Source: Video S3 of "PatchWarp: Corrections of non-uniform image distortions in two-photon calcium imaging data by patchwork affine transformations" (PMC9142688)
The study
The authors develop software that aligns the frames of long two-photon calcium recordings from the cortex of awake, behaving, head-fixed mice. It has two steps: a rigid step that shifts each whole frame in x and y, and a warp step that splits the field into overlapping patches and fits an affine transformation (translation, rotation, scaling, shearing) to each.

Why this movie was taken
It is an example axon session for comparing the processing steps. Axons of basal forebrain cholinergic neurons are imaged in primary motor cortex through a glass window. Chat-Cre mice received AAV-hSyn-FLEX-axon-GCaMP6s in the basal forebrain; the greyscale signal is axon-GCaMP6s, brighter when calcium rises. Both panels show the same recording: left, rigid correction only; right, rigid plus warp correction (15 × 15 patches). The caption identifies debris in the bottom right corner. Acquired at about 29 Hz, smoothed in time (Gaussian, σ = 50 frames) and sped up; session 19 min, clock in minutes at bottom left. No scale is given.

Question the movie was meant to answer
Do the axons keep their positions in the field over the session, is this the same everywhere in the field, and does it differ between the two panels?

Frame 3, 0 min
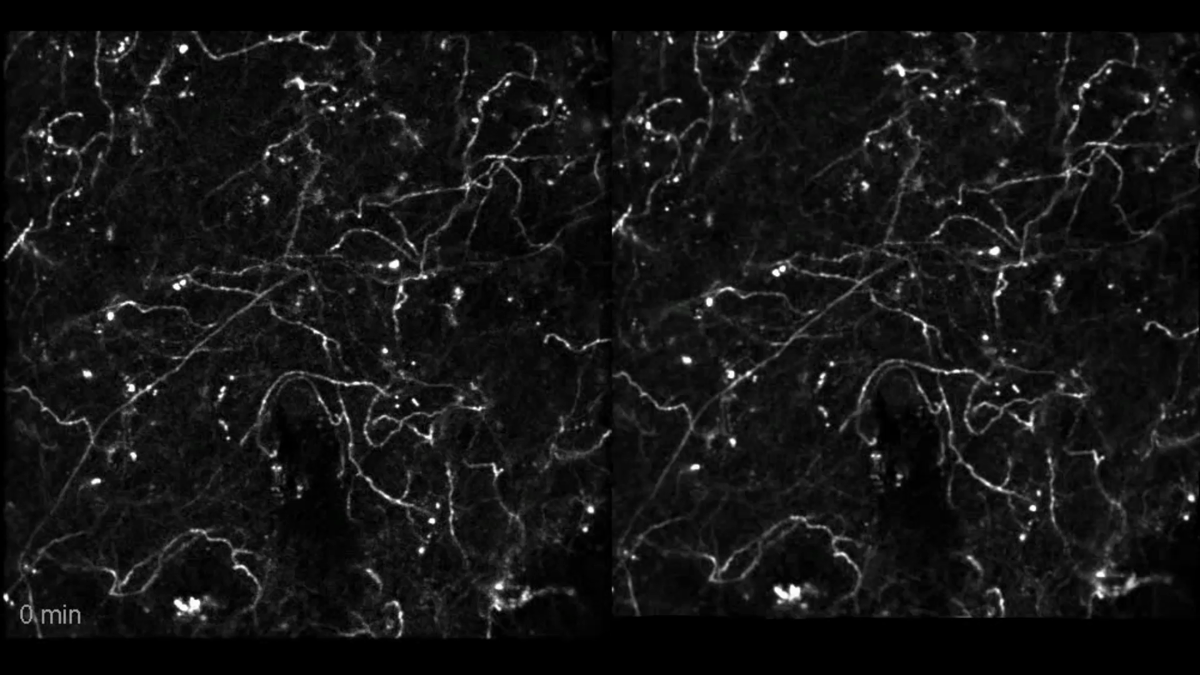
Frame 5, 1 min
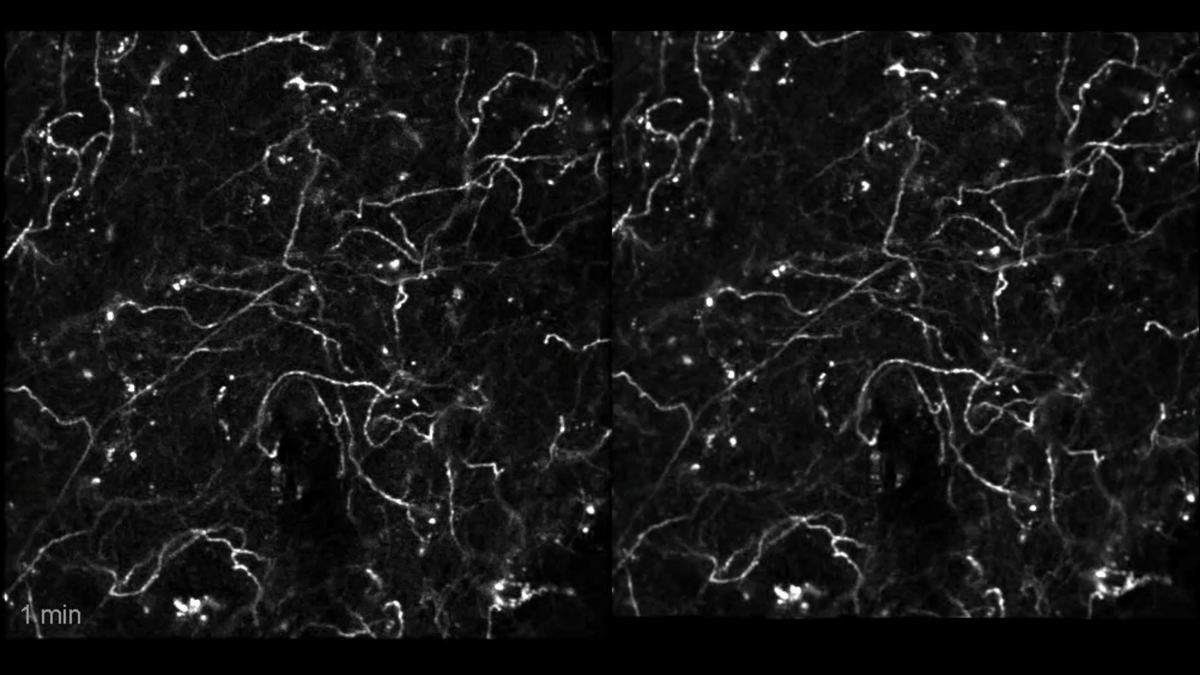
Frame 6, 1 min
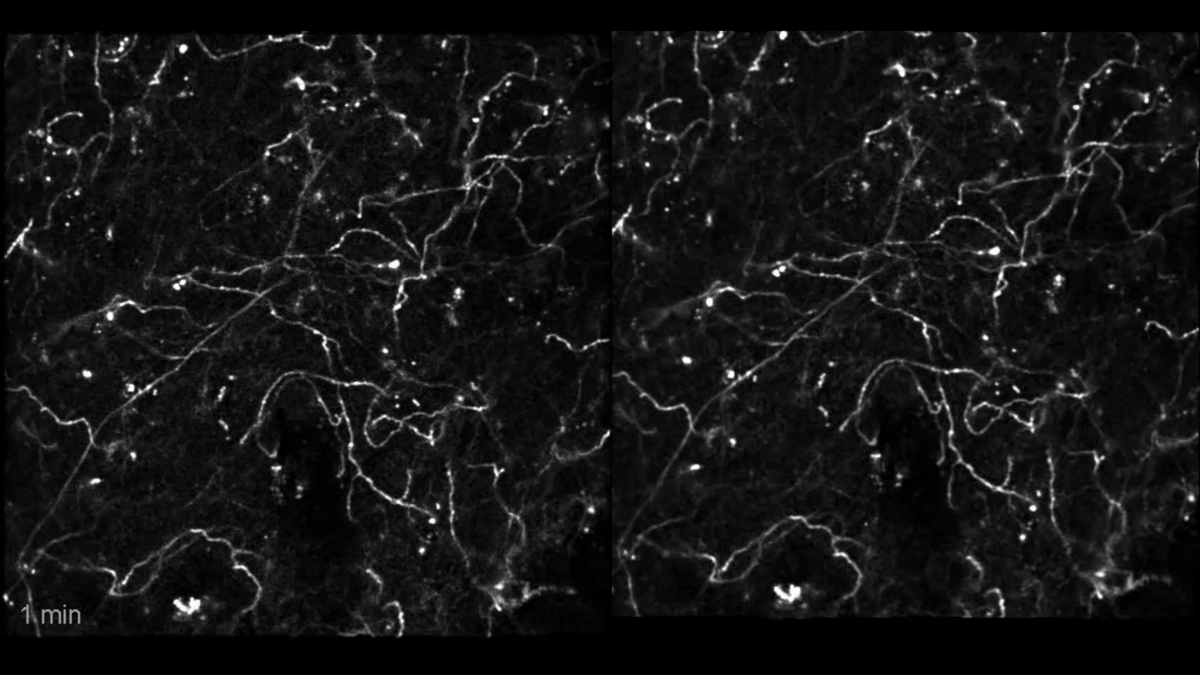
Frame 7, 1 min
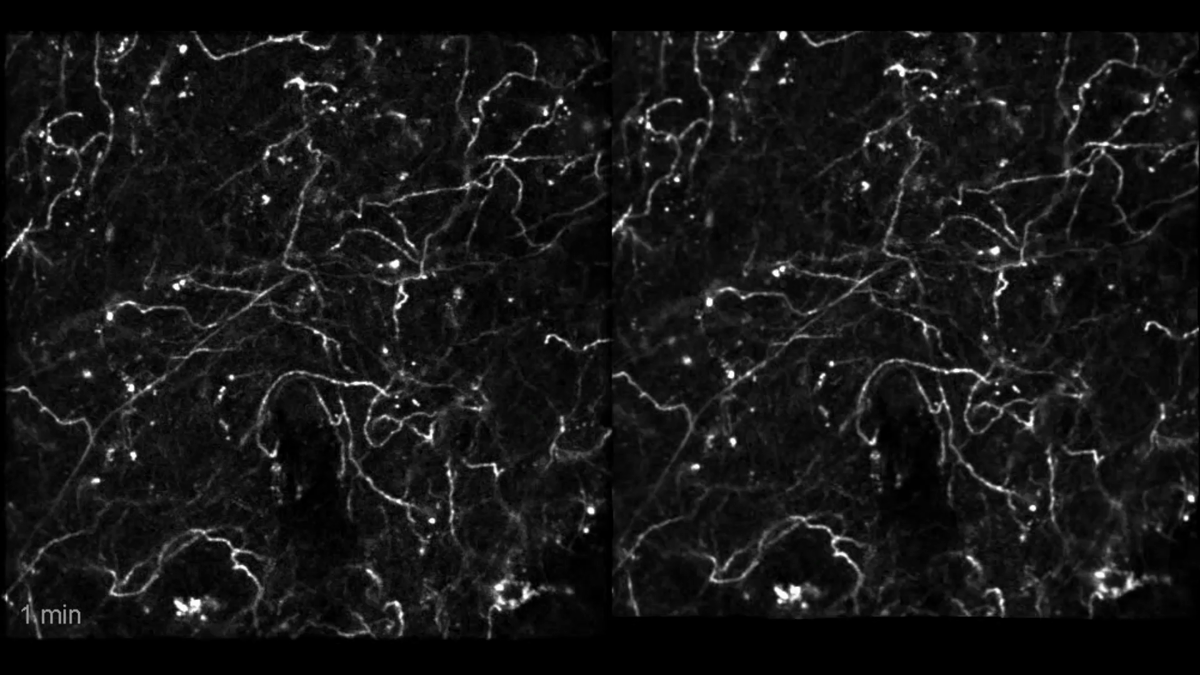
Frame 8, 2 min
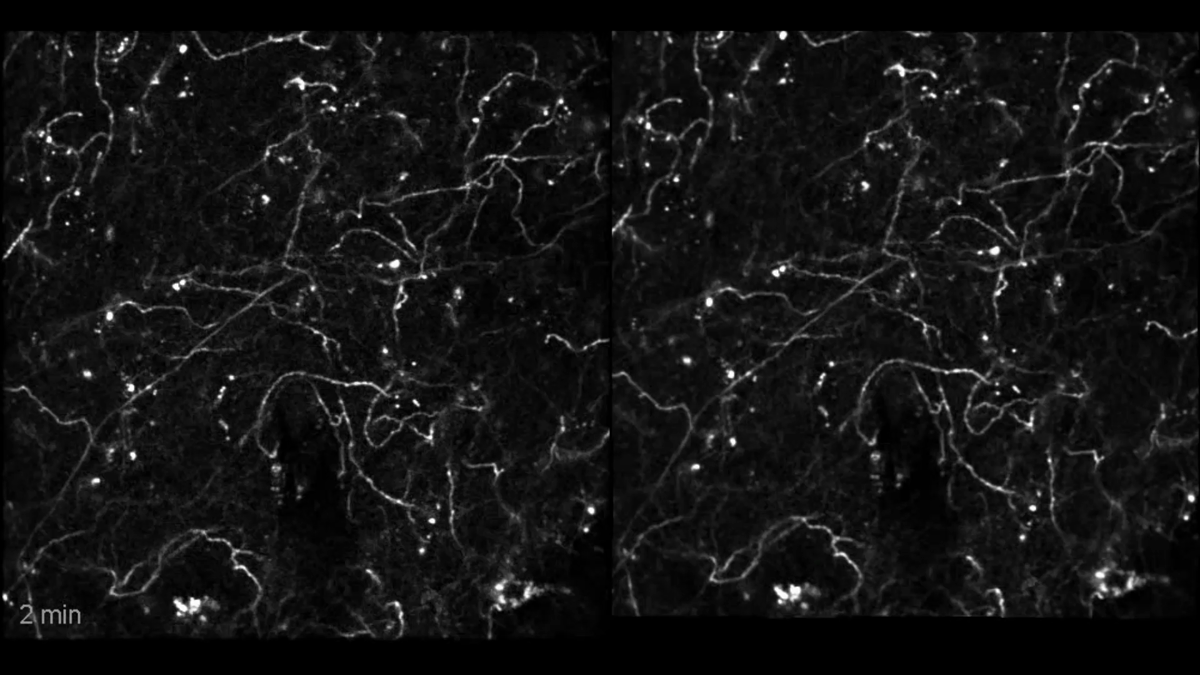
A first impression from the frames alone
A short bright rod beside the loops seems to break into a row of small dots and does not recover. In the first few minutes the structure is a compact, slanted, bright bar beside a single bead. From about 4 to 5 min it looks like two or three smaller, dimmer dots, and it stays that way to the end, although the surrounding arbor returns several times to much the same view (for example frames 6, 14, 31 and 38). Neighbouring loops and the arch do not change in this lasting way, so the usual depth swaps explain it poorly. It could be a short axon stretch becoming beaded, sensor-filled material being redistributed, granules moving in a phagocyte, or an intermediate depth seen only early on. The change is seen by eye in small panels; the cause is a guess.

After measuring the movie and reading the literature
Three packed bright grains spread along a line
In one spot of a living mouse's cortex, a tiny bright rod separates into three grains that shift along one line over 19 minutes, two of them closing up again, while two neighbouring grains keep their spacing; what the grains are was not tested.

What could not be tested comes first: there is no z-stack, second colour or full-rate data, so a slow depth change is not excluded and the identity of the grains is inference. There is one rod in one recording.

The change itself is plain. At full size a slanted bright rod lies 18 pixels from two round beads. From about 5 minutes it resolves into three dots in a row; late in the session one dot stands alone and the other two sit together. In fits, the row is longer in 44 of 44 frames from 17 to 60 than in any of the first 15, rising from about 5.7 to a peak of 9.8 pixels and easing to 7.3. The second gap widens, then closes below its start. The beads hold 9.0 pixels throughout (sd 0.23). So the rod does not simply break for good; grains shift along a line. Whether it was already three grains early is uncertain.

Focus is the main rival, because this movie jumps between views. With slow trends removed, view explains 1-7% of the spacings, no better than chance, though the same test finds 54% for the brightness of one bead. The eight largest view jumps alter the row by at most 0.32 pixel. In 40 of 40 best-matched early-late pairs the row is longer, by at least 1.7 pixels, although these reuse few frames and stop at frame 42. Against this, raw view components fit the first gap better than chance and the whole row marginally, so slow drift keeps about 15%. The rigid panel shows the same change, which excludes warping.

Identity is weaker. Grains and beads dim to 0.55-0.82 while nearby axons keep their brightness, no shaft is visible, and they do not follow the loop's fluctuations. That suits autofluorescent granules, known in microglia in this channel (PMC8973892). But the beads partly recover and brightness follows view, so dimming is not clean bleaching. Moving and splitting vesicle packets are known in developing axons (PMC3512030) and remain possible.

Two other sites show dots closing up, one clearly beside an axon that stays put; they were picked as extremes, so give no rate. The other movies are cell-body fields and cannot test this.

The paper does not mention it: its legend notes debris in another corner, and the axon panels in Figures 1, 3, 4, 6 and S2-S4 do not plot it. What is left as new is this one measured case of a familiar kind of event.

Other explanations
(a) Slow axial drift through a tilted or uneven row: about 15%. For: raw component fits above, and dimming coupled to view. Against: detrended spacing ignores view although brightness does not, jumps leave spacing unchanged, beads hold. Decisive test not available: z-stack. (b) Axon stretch becoming beaded: about 10%. For: linear, axonal sensor. Against: no visible shaft, two grains re-pair; a thin dim shaft cannot be ruled out. (c) Sensor-filled synaptic or vesicle packets sliding in an axon: about 15%; similar splitting is published in developing axons (PMC3512030); against: fading unlike the axons and no shaft, neither decisive. (d) Fast axonal organelle transport: under 3%; the fastest step is about 0.4 um per about 19 s against 1-2 um/s (PMC9718525); paused or slowed cargo remains possible. (e) Warp or registration artefact: under 2%; present in the rigid panel, and the beads do not share it. (f) Clipping hiding dots: under 3%; few clipped pixels and the whole row lengthens. (g) Motion blur early: under 2%; beads stay round.

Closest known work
Nearest: PMC8973892 (opened at passages): autofluorescent cytoplasmic granules in microglia, seen by 920 nm two-photon in the GCaMP6s channel, lowering calcium signal amplitude. Same: bright granules in that channel. Differs: the passages read do not report granule movement; our grains are not shown to be microglial. PMC10624656 (opened at passages): lipofuscin-like autofluorescence in microglial lysosomes of young mouse brain, removed by 12 h photobleaching of sections. Same: candidate grain type. Differs: fixed tissue, no movement. PMC3512030 (opened at passages): vesicle puncta in developing cortical GABAergic axons move, split and reappear, imaged every 20 s. Same: time scale and splitting. Differs: labelled vesicles, developing tissue. PMC9718525 (opened at passages): tagged organelles in cortical axons in vivo at 1-2 um/s. Same: organelle movement in living cortex. Differs: tagged and far faster. Ten searches, titles and abstracts only (36 among them), found no report of a row of grains spreading like this. Left as new: only this measured instance, one row of three grains in an adult awake cortex recording.

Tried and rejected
Free fits jumped to the neighbouring bead in frames 53, 57 and 59; replaced by masked, constrained fits. Moment-based length was contaminated by surroundings. Raw component regression mixes depth with time; repeated with detrending and circular-shift nulls. Bleaching as a clean marker of autofluorescence was weakened: beads partly recover and brightness follows view. Field-wide tracking (135 puncta, late/early amplitude median 0.89, 128 pairs with median range 1.21 px) missed the rod and includes spot swaps, so the two other sites were checked by eye in all 60 frames. A third candidate pair near x 497, y 298 (8.3 to 4.2 px) fades badly late and is not counted. The first version of this report contained a mistyped BIC comparison and a wrong lower bound (863), corrected from a check.

